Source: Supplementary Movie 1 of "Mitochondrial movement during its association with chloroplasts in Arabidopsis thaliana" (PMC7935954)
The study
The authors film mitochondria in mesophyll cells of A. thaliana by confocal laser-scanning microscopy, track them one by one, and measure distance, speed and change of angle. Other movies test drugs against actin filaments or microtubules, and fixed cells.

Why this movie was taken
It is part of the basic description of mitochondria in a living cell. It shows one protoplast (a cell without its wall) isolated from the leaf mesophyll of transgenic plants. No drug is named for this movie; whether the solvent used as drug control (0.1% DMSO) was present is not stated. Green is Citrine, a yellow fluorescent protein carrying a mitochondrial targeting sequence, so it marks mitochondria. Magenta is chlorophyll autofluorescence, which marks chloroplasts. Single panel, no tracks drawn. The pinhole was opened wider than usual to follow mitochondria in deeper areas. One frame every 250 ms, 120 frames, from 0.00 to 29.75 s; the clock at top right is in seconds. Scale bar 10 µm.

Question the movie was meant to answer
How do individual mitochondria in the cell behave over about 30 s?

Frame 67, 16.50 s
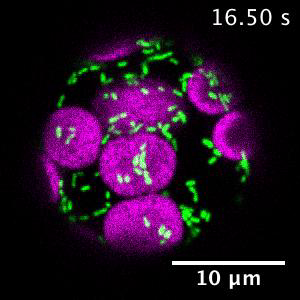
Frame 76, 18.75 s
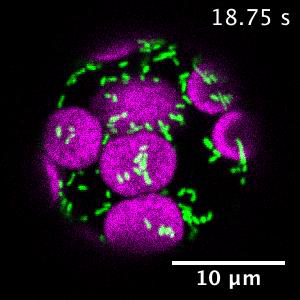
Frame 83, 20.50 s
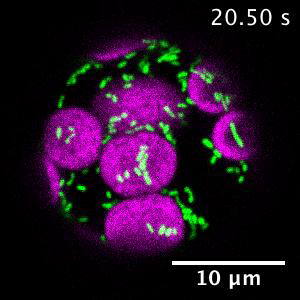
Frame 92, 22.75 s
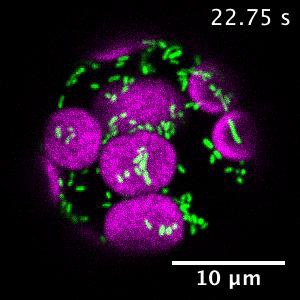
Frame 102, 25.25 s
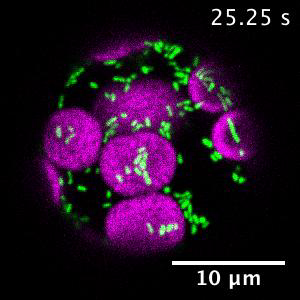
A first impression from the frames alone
An unusually long mitochondrion slides onto a chloroplast and then parks there. Seen: a Citrine-filled body about 2.5 µm long, where most are about 1 µm, extends from the border, travels over the chloroplast until about 20 s, then stays almost still with a nearly constant orientation for the remaining 9–10 s. Inference: this resembles a change from motor transport to capture at a chloroplast. Stalling at the end of an actin track, or filling a groove in the chloroplast surface, is also possible. Its length could come from end-to-end fusion, stretching, or a long rod previously seen end-on.

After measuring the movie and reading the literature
Long mitochondrion stops on chloroplast, then backs out
In one cell, one mitochondrion nearly three times the usual length slides over a chloroplast, almost stops for about seven seconds, and then starts back along the same line, so the film shows a pause and not lasting capture.

Three things this claim needs could not be tested: labelled actin, depth, and whether stops are commoner on chloroplasts than elsewhere. What follows is one event in one cell.

Most mitochondria in this leaf-cell protoplast look like short rods, with a median length of 0.87 µm. One is about 2.4 µm long. It emerges from a cluster at the lower border of the right-hand chloroplast and slides over the chloroplast face, with a largest step speed of 1.19 µm/s. It then nearly stops. So far the first reader is right.

Two parts need correction. First, the rod does not stay. It creeps forward at 0.13 and then 0.05 µm/s, edges back from frame 110, and in the last six frames goes 0.66 µm back the way it came. The chloroplast edge and a neighbouring mitochondrion each shift by only about 0.07 µm. The near-stop lasted about 7.5 s. Second, its apparent growth is mostly a merged outline: the rear edge sits in the cluster until frame 77, and local green signal roughly doubles as the rod appears. A long rod rising into the focal slice explains this best, although the display is close to saturation.

Run, stop and return lie on the rod's own axis. One smaller body also moves onto the chloroplast edge and back, though at a different angle, so a shared track would have to curve. I favour a temporary stop in two-way movement along a linear guide, probably actin, at about 60%. Lasting capture is not supported. A weak, reversible hold or confinement in a surface hollow is not excluded: in the cytochalasin movie, rods lie still in the dark centre of a chloroplast. The paused rod's step speed is like that of 13 other bodies in the cell, so its motion does not tell these apart.

The paper covers most of this. Its tracked version of the same cell follows this path as track 15, ending in a small hook. It classes about 41% of mitochondria as partly associated with chloroplasts and proposes that chloroplasts may inhibit actin-based movement. It does not describe the long rod or its return. Reversals are known in Arabidopsis root hairs, and elongated plant mitochondria are known too. None of four movies of other cells showed the full sequence in the frames I sampled. This is ordinary behaviour, seen clearly once; the useful correction is that the parked mitochondrion backs out.

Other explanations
1. Hold by a chloroplast contact (first reader), about 20% as the main cause of the stop. For: the paper reports slow, wiggling mitochondria on chloroplasts and association without F-actin; rods lie still on a chloroplast in cytochalasin; plateau speed is like that of other bodies. Against: the rod leaves within 7.5 s. Lasting capture is not supported; a weak, reversible hold is not excluded.
2. Steric guide, about 15%: the rod lies in the hollow or thin cytoplasmic film at the chloroplast face. For: it stays in the dark zone of the chloroplast section, and rods in Movie 5 lie in a similar dark centre. Against: a groove alone does not drive a run and return at 0.4-1 µm/s; it could act together with a track.
3. Chloroplast or stage drift, under 3%: edge shift 0.07 µm against 0.66 µm.
4. Source of length. Pre-existing long rod rising from depth, about 70% (green budget). Chain of short bodies, about 15%: no dip, but saturated. Fusion or stretching, about 15%: not seen, but the crowded origin hides it.
5. Rod projected over, not touching, the chloroplast: cannot be excluded in one open-pinhole plane.

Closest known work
Nearest: PMC7935954 (source, opened). Same event drawn as track 15 and its class counted. Left as new: only the description of one long rod's axial stop and return.
PMC3953408 (opened at search words): in Arabidopsis root hairs, over 16 s, 19 mitochondria turned on an F-actin loop, 11 reversed on straight F-actin cables and 12 with no obvious bundles. Same reversal, actin labelled; different cell type, no chloroplast.
PMC4585081 (opened at search words): elongated mitochondria occur in normal Arabidopsis, depending on light and sugar, linked to ER. Same shape; no stop on a chloroplast in the passages read.
PMC13012880 (opened at search words): mitochondria are slower in Arabidopsis mesophyll than epidermis. Same tissue; passages read do not report this sequence.
PMC9802074 (abstract opening only): light-dependent closeness of mitochondria, peroxisomes and chloroplasts in electron microscopy.

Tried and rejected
Drift or chloroplast motion as cause of the return: rejected. Lower jiggle as a sign of capture: plateau step speed is no different from other bodies, and before arrival the rod is merged with the clump, so no clean 'before' value exists. True lengthening during emergence: not supported. First length census used a solidity cut that discarded the rod itself (1 detection); redone with a looser cut that finds it in 44 frames. Its detections in Movie 11 come with overlay text and lines and are not counted. One shared straight track for rod and small body: not supported, axes 111° and 91°. Whether stops are commoner on chloroplasts than in free cytoplasm: not measured, because crowding prevents reliable automatic tracking.

